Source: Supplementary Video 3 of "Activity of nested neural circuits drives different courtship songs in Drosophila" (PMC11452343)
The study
Courting males vibrate their wings to make two song types, pulse (trains of discrete pulses) and sine (a continuous hum). The authors use two-photon calcium imaging of the ventral nerve cord (VNC) in tethered males to ask how the two are controlled.

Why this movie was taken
It is one example trial of volumetric imaging in the wing-related neuropils. The caption says "in dPR1 neurons", but the frame label and text indicate pan-neuronal expression of the calcium indicator jGCaMP7f. Red light activates CsChrimson in a separate "song driver" line, used to induce song. Right: raw fluorescence, one panel per z-plane (eight visible; planes 4 µm apart, about 7 volumes per s); black to red to yellow is taken to mean increasing signal. Top left: right-wing microphone trace; a red box marks light stimulation. Bottom left: schematic of the imaged volume. The clock runs from -2.00 to 7.96 s, with zero presumably at light onset. No scale bar.

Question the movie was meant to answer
Does calcium signal across the imaged VNC volume change during stimulation and singing, and if so where, when and with which song type?

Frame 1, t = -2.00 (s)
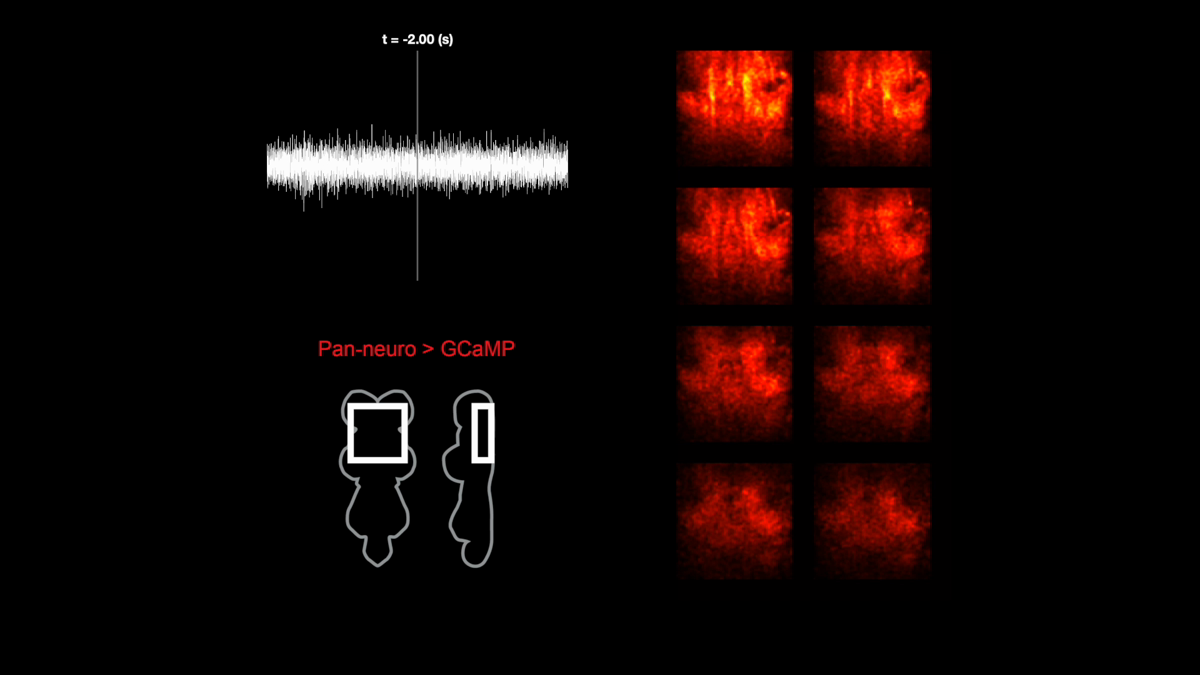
The male's song circuit is at rest, before any stimulation. Its wing motor network lies in the dorsal thoracic ventral nerve cord, where the schematic places the imaged volume. Here descending axons from the brain meet local interneurons and the dendrites of wing motor neurons. From other work, courtship commands arriving here recruit premotor neurons that pattern the wing muscles into either pulse or sine song. With pan-neuronal jGCaMP7f, each spot reports pooled calcium from many neurites, so no single type, dPR1 included, can be picked out. The red light will drive CsChrimson in the song-driver neurons, testing which regions of the network join in and whether they do so differently for each song type.

For now, the wing microphone picks up only a steady noise band, with no regular pulse trains or sustained hum and no light box in view. Neurites already glow in front-to-back streaks, probably longitudinal axon tracts, and in broader patches of synaptic neuropil, stronger on one side. This raw baseline mixes indicator density with tonic activity, so brighter does not necessarily mean more active. The dimmer planes are probably deeper, where tissue scatters light. Song-related activity will have to appear as a change from this pattern.

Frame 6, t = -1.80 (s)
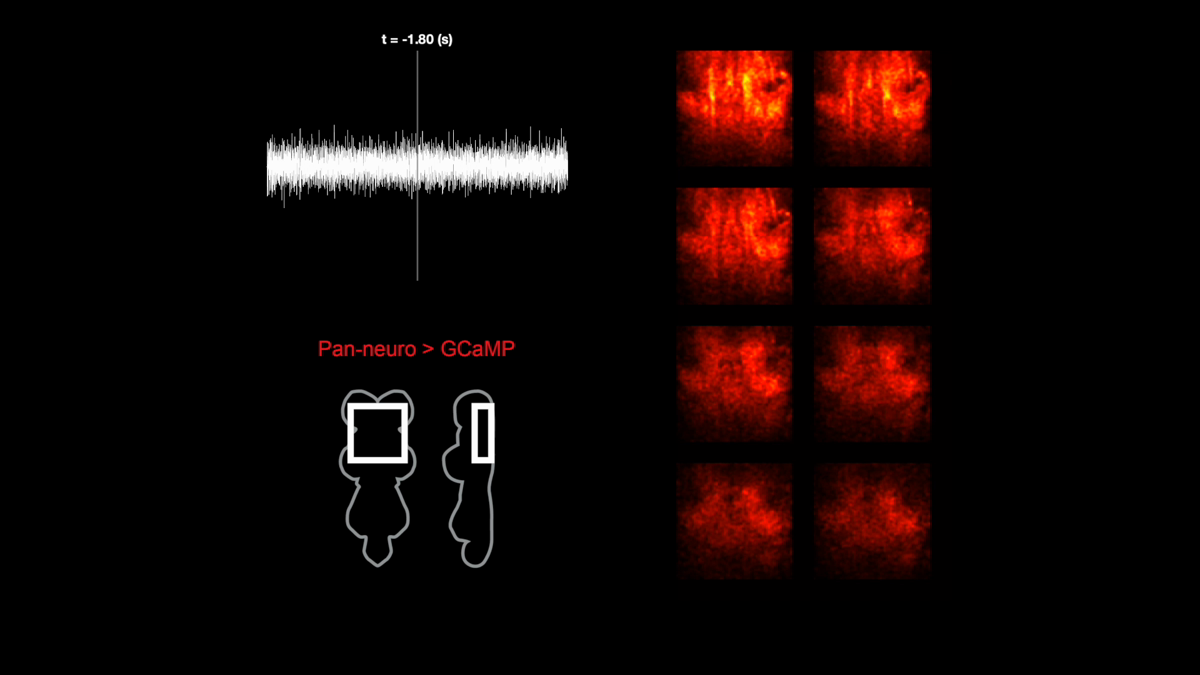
The male stays silent and his song circuit has not yet been stimulated. The microphone records only noise, with no pulses, hum or light box. If the centre line marks the present, the trace also shows the next 0.8 s or so, so he will sing nothing until at least about -1.0 s. Probably the premotor network lacks the descending drive it needs to start song.

The calcium picture cannot yet add to this. A new imaging volume arrives only about every 0.14 s, and the one displayed here is still the volume shown at -2.00 s, so the unchanged tracts and lateral patches are the same measurement and not evidence of steady firing. Each volume also carries some history: jGCaMP7f fluorescence took about 0.28 s to fall by half in one in vivo test (PMC10060165), so activity from just before the movie began could still be contributing to this glow. Later silent volumes are needed before it can serve as a resting reference.

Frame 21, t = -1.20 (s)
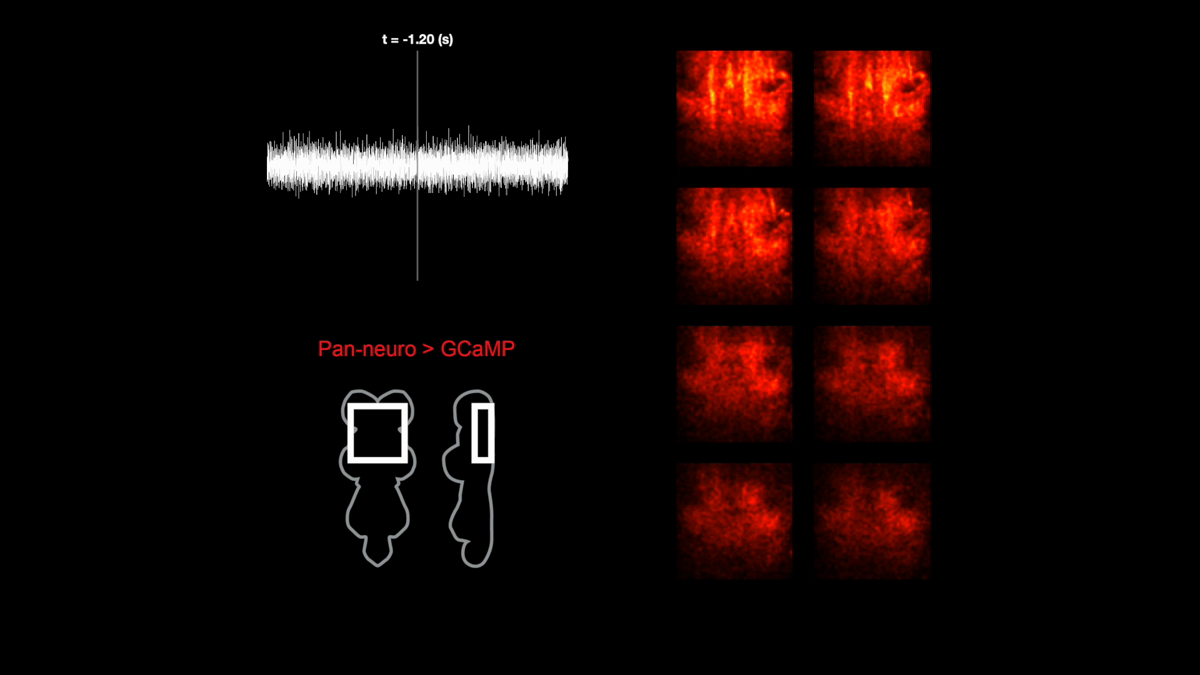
The male stays silent while parts of his wing network settle toward rest. Over the five volumes of this interval, calcium falls by roughly 10% in the posterior neuropil near the midline in the deeper planes and in the lateral neuropil behind the dark gap, and by about 5% on the opposite side, whereas the anterior tracts barely change. The decline is gradual and regional, so it is unlikely to be frame noise, bleaching of the whole field or a drifting focus. It probably reflects earlier activity subsiding, or indicator calcium clearing after it, although nothing in the movie shows what that activity was.

By -1.20 s the signal in these regions is close to level, so this is a better reference than the first volume. The microphone shows no pulse train or hum and the light box is absent. Whatever activity is fading was not producing audible song here, so modest calcium in these regions does not by itself mean singing.

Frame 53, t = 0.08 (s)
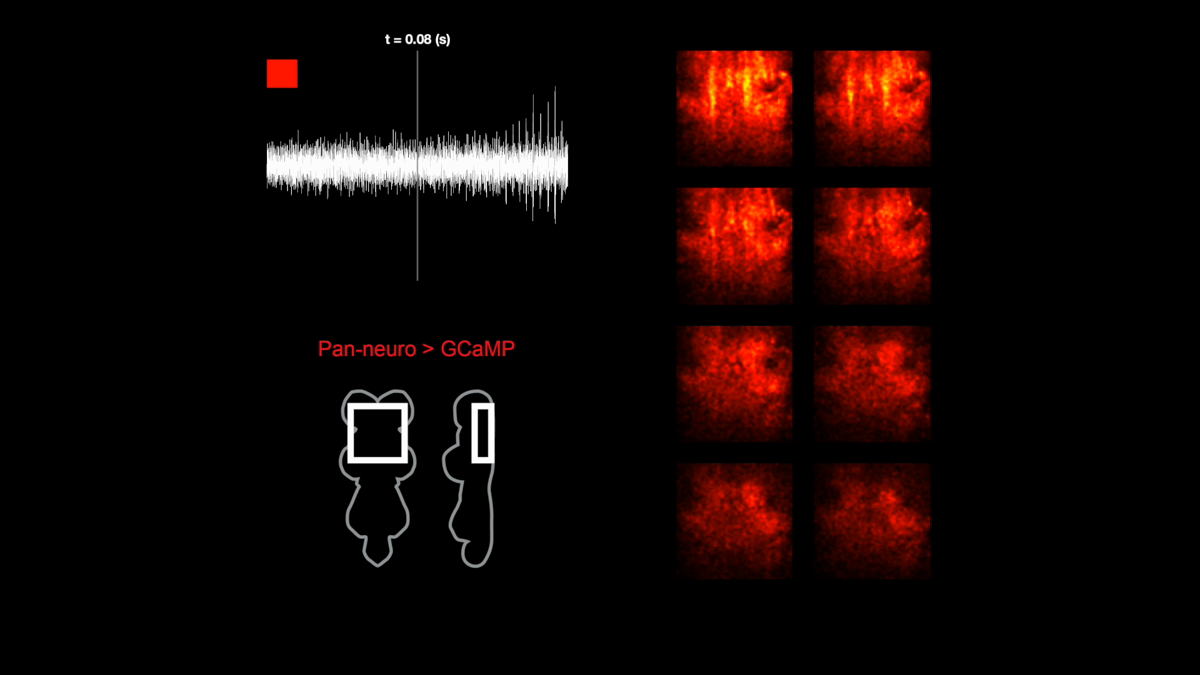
The red light has just come on, so CsChrimson should now be depolarizing the song-driver neurons, and the first volume after onset already shows a small calcium rise at the anterior end of the wing network. Signal there is up about 8% in the shallow planes and nearly 20% in the dim deeper ones, mostly near the midline and on the brighter side. The posterior midline and lateral neuropil are still at baseline. Light leaking into the detector should raise all regions alike, so this regional rise is more likely neural, perhaps driven or recruited axons entering from the front. It is one volume and only a few times the baseline fluctuation, so it needs to persist to count.

The microphone trace at the centre line is still noise, while evenly spaced, discrete pulses of growing amplitude enter from its leading edge. If that line marks now, the male will begin pulse song about half a second after light onset. Such a delay probably reflects gradual build-up of drive in the premotor network, and the growing pulses may reflect wing extension or increasing muscle recruitment.

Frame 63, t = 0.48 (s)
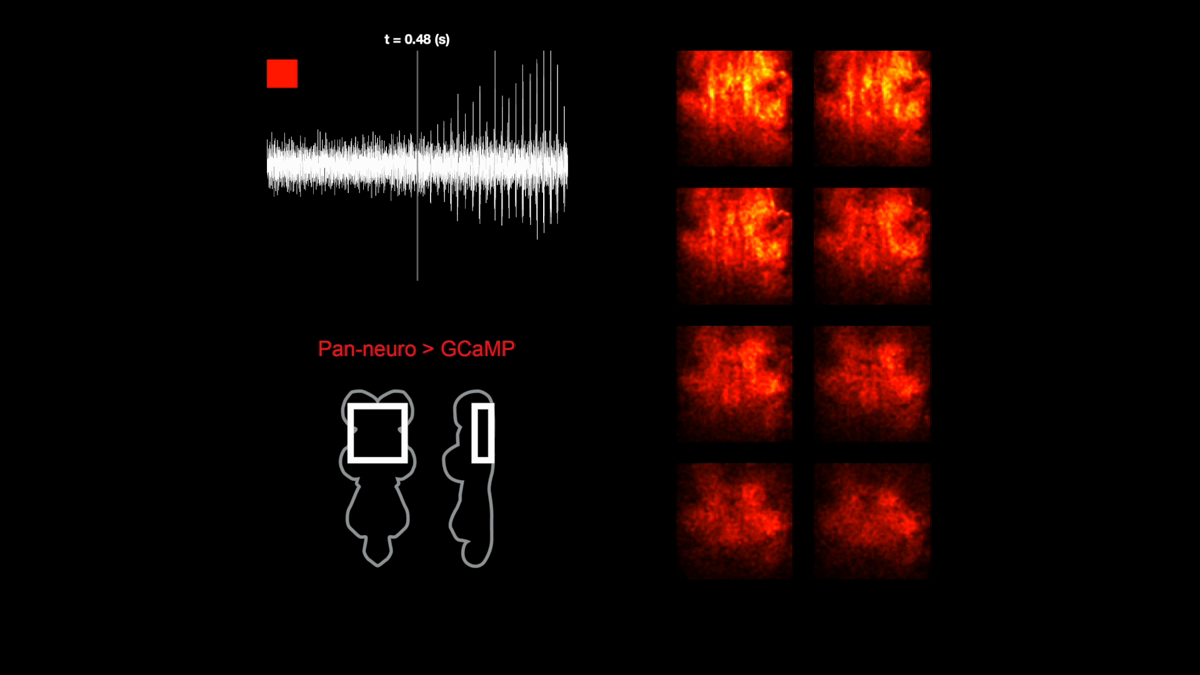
The song-driver neurons' activation is now spreading back through the wing network, and calcium rises before the male's first audible pulse. The anterior rise seen at light onset has persisted and grown: that region is up about 15 to 20% by 0.2 s and about 22% by 0.48 s. The posterior midline and lateral neuropil barely move until about 0.2 s, then climb steeply, so by 0.48 s the lateral patch behind the dark gap is up about 25 to 30% and the posterior midline neuropil about 60% in the deeper planes. This front-to-back order fits incoming drive that then recruits local song circuits. Its regional timing argues against stimulation light leaking into the detector, which should appear at once and everywhere.

The first faint pulses lie just ahead of the centre line, at about 0.55 s. Their scrolling supports that line as "now". Pulse spacing is a little under 40 ms, typical of *Drosophila melanogaster* pulse song. Because calcium leads sound by several tenths of a second, premotor recruitment probably precedes effective wing movement, although silent wing extension and its sensory feedback could contribute.

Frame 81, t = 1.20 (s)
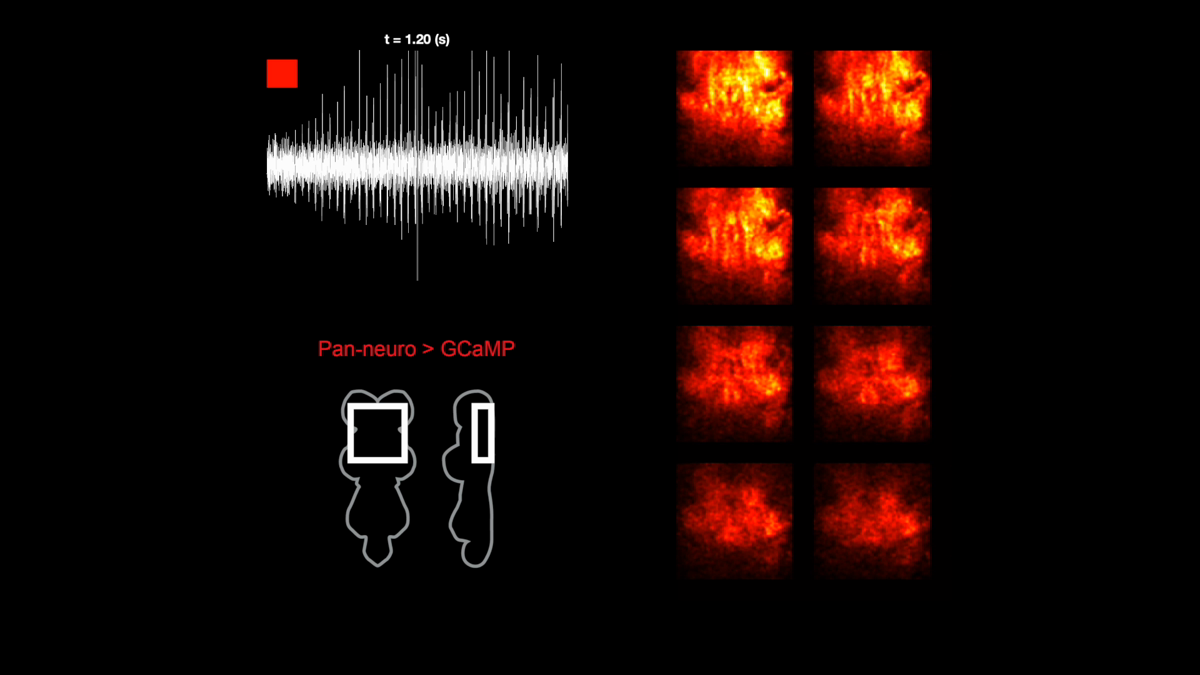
The song-driver neurons now hold the wing network in a sustained pulse-song state. The male sings an unbroken train at about 37 ms spacing, and his pulses grow louder from roughly 0.55 to 1.2 s. The rhythm stays steady while loudness climbs, so the timing circuit probably engages early, whereas wing extension or motor recruitment builds up more slowly. Wing position relative to the microphone could also change loudness.

Calcium climbs smoothly and has roughly doubled its rise since 0.48 s. The lateral neuropil behind the dark gap is now 50 to 60% above baseline, the posterior midline neuropil about 45% in shallow planes and about 100% in deeper ones, and the lateral neuropil of the opposite side 30 to 40%, so the driver recruits a distributed network on both sides. The continued climb, well beyond the indicator's own lag, suggests that drive is still accumulating. Volumes at 7 per second cannot resolve pulses at about 27 per second, so the signal reports summed drive, including possible wing sensory feedback. No clear sine hum appears, so song types cannot yet be compared.

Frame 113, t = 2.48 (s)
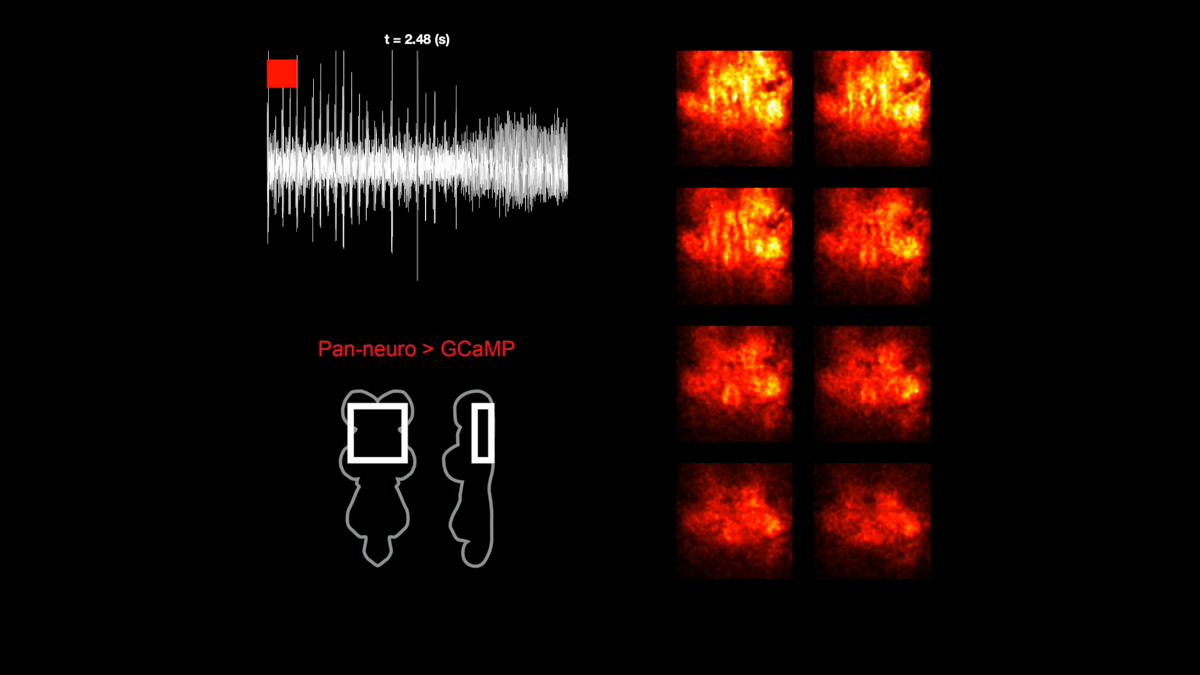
The song-driver neurons, still under red light, keep the male in pulse song for another 1.3 s, but his pulse circuit is flagging. His pulses slow from about 37 ms apart to about 44 ms, and many weaken after about 2.1 s. The leading part of the trace shows the last pulses spaced 50 to 60 ms apart, the final one about 0.2 s ahead, then a swelling continuous oscillation, probably sine song. If the light stays on until then, a premotor state change, rather than loss of the stimulus, would probably drive the switch.

Calcium in the wing network has climbed further since 1.20 s and is now at or just past its peak. The lateral neuropil behind the dark gap reached about 90% above baseline in shallow planes and the posterior midline neuropil about 130% in deeper ones near 2.2 to 2.3 s, and both have since slipped slightly as the pulses weaken and slow. All of this belongs to pulse song, since the hum has not begun. It provides the reference for comparing sine.

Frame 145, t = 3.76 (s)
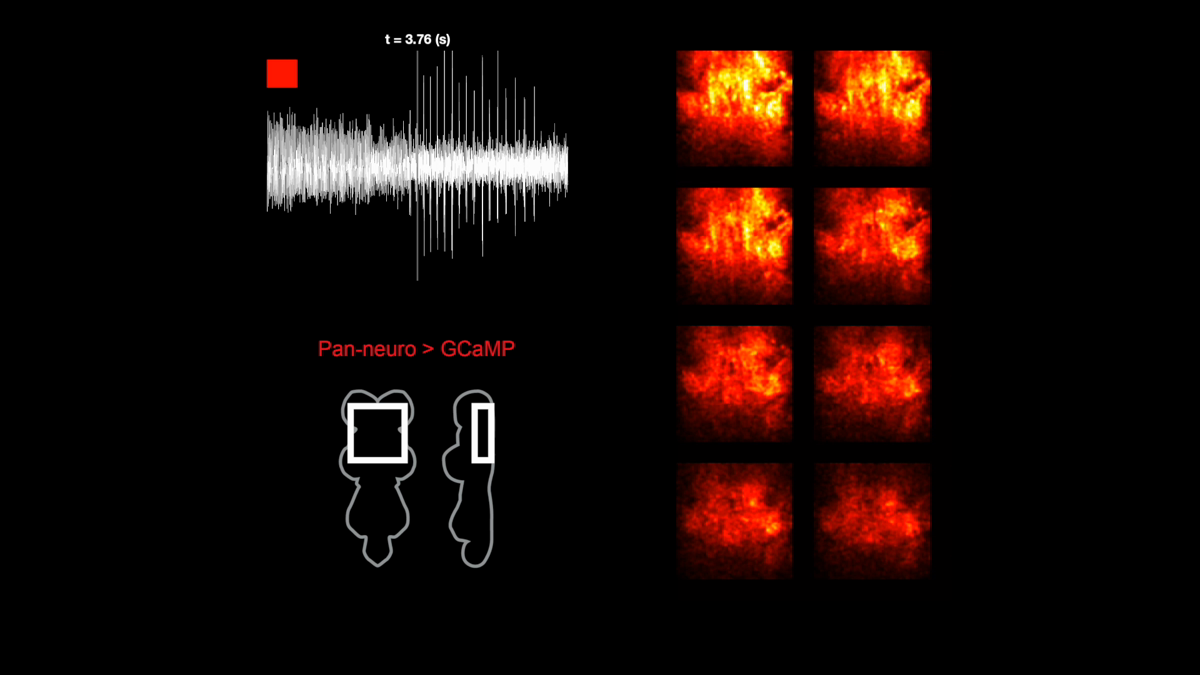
The wing network has switched from pulse to sine song and is now switching back, all under unbroken red light. The swelling hum reaches "now" at about 2.75 s, weakens after about 3.5 s and gives way near 3.75 s to loud pulses about 37 ms apart. Because the stimulus outlasts both switches, ongoing or feedback-driven premotor changes probably choose the song type, while the driver keeps the male singing. The returning pulses are loud almost at once, unlike the first train, probably because the wing is already extended.

Calcium stays high throughout the hum, so sine does not need this network to fall silent, but two regions drop out selectively. The posterior midline neuropil, a pair of streaks flanking the midline, falls from about 125% above baseline at 2.48 s to about 70% in deeper planes, and the lateral neuropil behind the dark gap falls less, from about 87 to 73% in shallow planes. Anterior tracts and the opposite lateral neuropil hold or rise slightly, so bleaching or a general loss of drive does not explain the drop. These regions probably contain many pulse-recruited neurites. No region appears uniquely active during sine, although pooled neurites could hide sine-specific cells.

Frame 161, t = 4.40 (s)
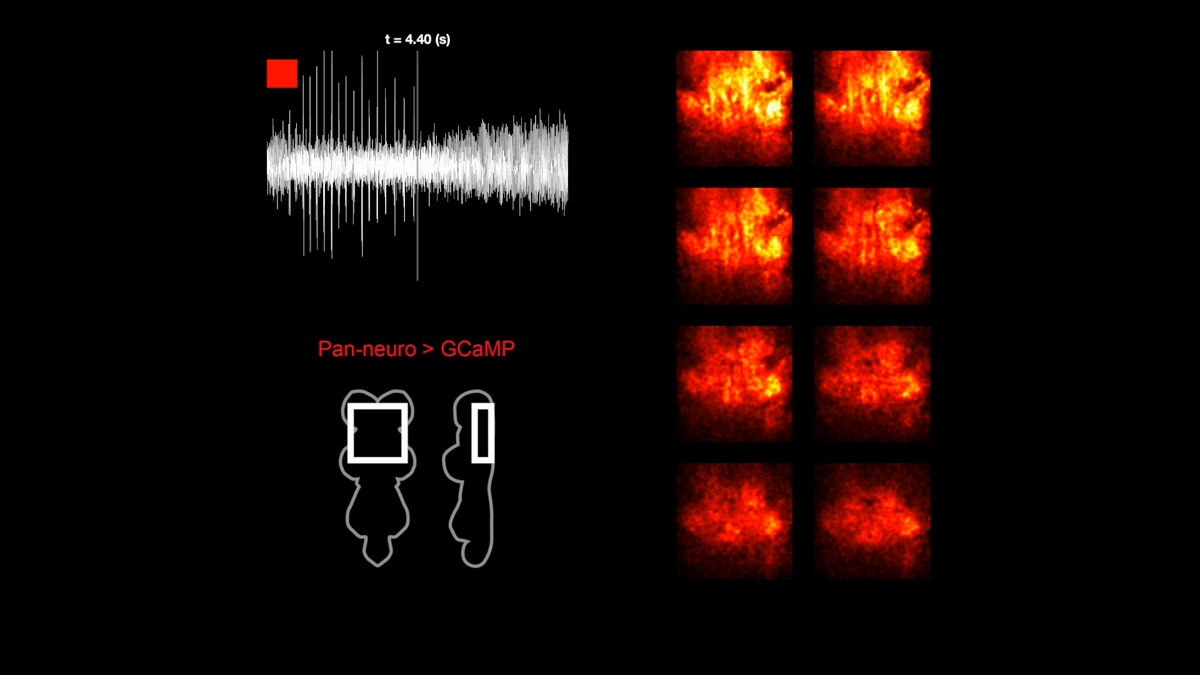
The wing network completes a short second pulse bout and is about to return to sine, with the song-driver neurons still under red light. The male sings about 0.6 s of loud pulses, the last just before 4.40 s, and their spacing lengthens from roughly 37 to 50 ms toward the end. Ahead, the trace holds only noise for about 0.15 s, then a hum swells. Repeated alternation under constant light strengthens the idea that premotor dynamics choose the song type. The slowing pulses probably mean that excitation of the pulse circuit is waning before sine takes over.

The regions that dimmed during sine are recruited again. The posterior midline streaks return from about 70 to 120% above baseline in deeper planes, almost their level in the first bout, and the lateral neuropil behind the dark gap regains about 10 percentage points. Calcium elsewhere stays high with little change, and some shallow tracts nearer the midline dim slightly. Because the whole field does not brighten together and the cord scarcely moves, renewed recruitment of pulse-preferring neurites is the best explanation. If both regions dim again during the coming hum, the case will be stronger.

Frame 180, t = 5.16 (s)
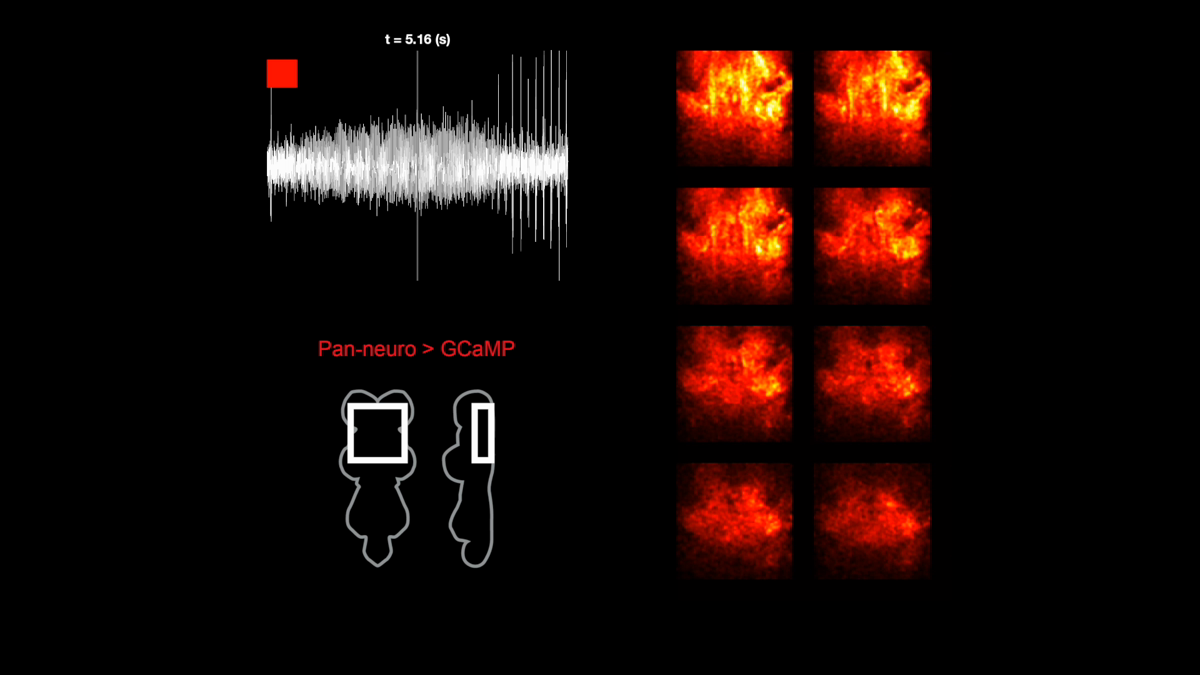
The wing network has settled into a second sine bout under constant red light. The male's last pulse is followed by about 0.15 s of near-silence, then a hum that begins near 4.55 s, swells over roughly 0.3 s and is still strong at 5.16 s. The upcoming trace shows it fading before loud pulses about 40 ms apart resume near 5.6 s. At this pair of switches, sine builds up gradually, whereas pulses return quickly. This probably reflects progressive recruitment of sine premotor and motor neurons as pulse drive releases them; other work supports mutual inhibition with rebound excitability between the two circuits, contained within the nerve cord (PMC10600009).

The predicted dimming has occurred. The posterior midline streaks fall from about 120 to 80% above baseline in deeper planes, and the lateral neuropil behind the dark gap from about 82 to 69% in shallow planes, close to their levels in the first sine bout. The anterior tracts and the opposite lateral neuropil barely change. Both regions have now fallen in two hums and recovered in the pulse bout between, which makes a pulse preference likely. The rest of the network appears shared between songs.

